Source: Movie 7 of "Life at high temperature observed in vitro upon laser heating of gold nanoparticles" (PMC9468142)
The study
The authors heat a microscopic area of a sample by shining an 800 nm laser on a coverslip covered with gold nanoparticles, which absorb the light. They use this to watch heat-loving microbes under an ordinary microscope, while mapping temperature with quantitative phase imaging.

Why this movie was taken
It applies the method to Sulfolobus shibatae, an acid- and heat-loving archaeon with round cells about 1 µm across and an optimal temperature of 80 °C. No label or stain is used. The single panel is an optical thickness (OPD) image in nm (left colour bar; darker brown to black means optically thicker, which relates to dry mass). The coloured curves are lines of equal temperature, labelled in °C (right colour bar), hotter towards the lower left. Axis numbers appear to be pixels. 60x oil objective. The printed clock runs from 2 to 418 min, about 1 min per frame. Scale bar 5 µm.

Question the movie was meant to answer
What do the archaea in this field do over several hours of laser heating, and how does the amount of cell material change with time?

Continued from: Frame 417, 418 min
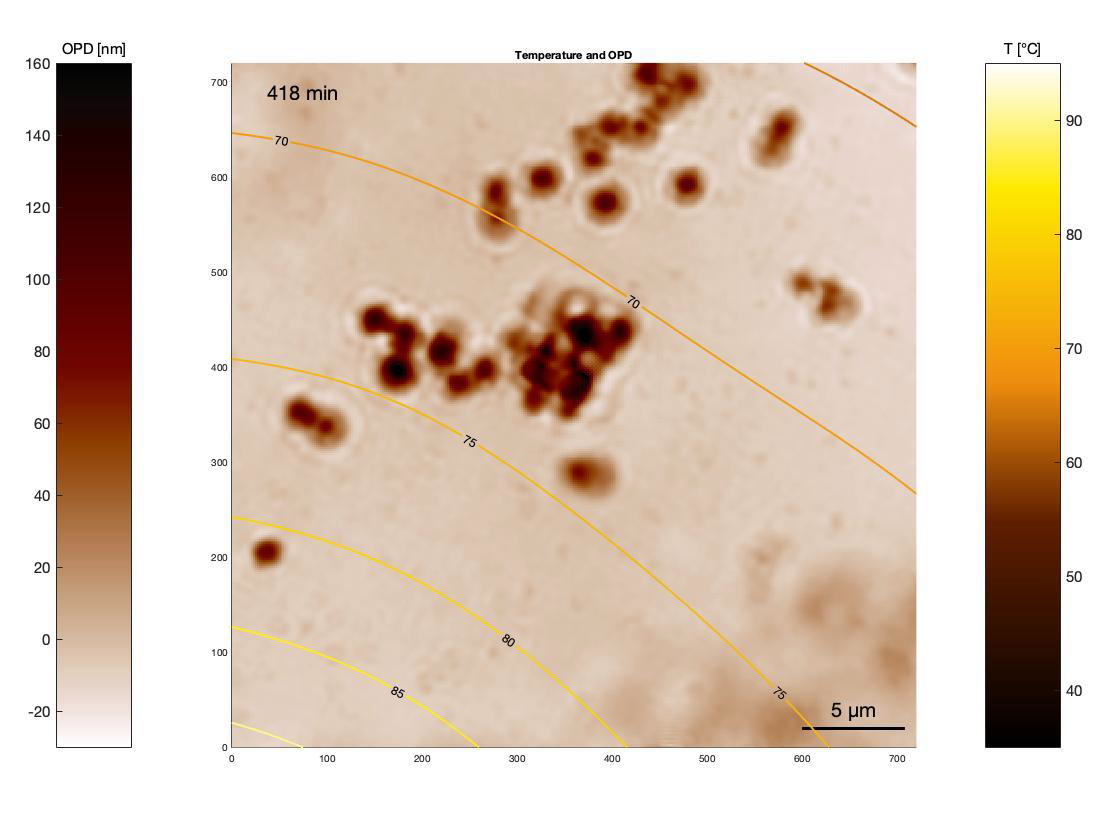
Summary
Sulfolobus shibatae lives in hot acid, where attached cells can take up nutrients, add dry mass and divide while exchanging with suspended cells. Here the glass is almost bare until 12 min. A group about 3 µm wide lands at 72-73 °C within one minute, then gains material smoothly: its optical thickness summed over area doubles by 45 min. It loses about a third of the total at 58 min, then rises roughly eightfold to about 314 min, when it spans about 7 µm. Sudden unfoldings (48, 108 and 160-164 min) leave the total almost unchanged, so they are cells sliding apart, while the steady rise fits growth.

From 303 min, cells and joined pairs arrive from the liquid within single minutes. Some hold, probably by pili, while others leave. Attached groups between about 66 and 77 °C then gain material in place, doubling in roughly 30-60 min. Bodies open into smaller lobes at 369, 384, 392, 397, 412 and 416 min, by division or toppling. The first cluster stops gaining after about 314 min and sheds about a tenth of its material at 336 min.

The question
The movie answers much of this. The archaea attach, gain material, rearrange, detach and probably divide. Total attached material rises from almost none to about 2000 nm µm² at 302 min, nearly all in one cluster, and about 5500 at 418 min. Before 303 min growth is the best explanation, because the gain is smooth. The cluster doubles in about 35-40 min at first, then adds a nearly constant amount per minute. After 303 min the rise is roughly half landing and half gain by bodies already attached; the field edge makes that split approximate. Division is likely but unproven: splits at 369, 384 and 416 min conserve material, yet no furrow is resolved. The values are read back from the displayed colours, so they are relative measures.

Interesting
1. The cell at 81-82 °C, nearest the stated optimum, gains nothing from 340 to 418 min and even declines by about 5%, while groups at 66-77 °C double in well under an hour. I am sure of the difference, but it is one cell, which may be dormant, stressed or dead. Many cells along the gradient, with a viability dye validated in hot acid, would test whether it is heat.

2. The early doubling is several times faster than Sulfolobus acidocaldarius in batch culture (3.7-8 h at 65-80 °C, PMC12016520). Unusually fast growth, unresolved recruits or material deposited on attached cells could explain it. Heat-killed cells under the same laser would separate these.

3. The main cluster stops gaining although small groups beside it do not. Crowding, nutrient or oxygen shortage, or shedding that balances growth are guesses. Shedding could also help supply the suspended clumps. Imaging above the glass, with fresh medium flowing past, would test both.

4. The cluster's rim toward 70 °C stays thin, pale-centred and mobile. These may be tethered cells off the focal plane, or emptied envelopes. My confidence is low. Focal stacks with membrane and DNA stains would distinguish them.

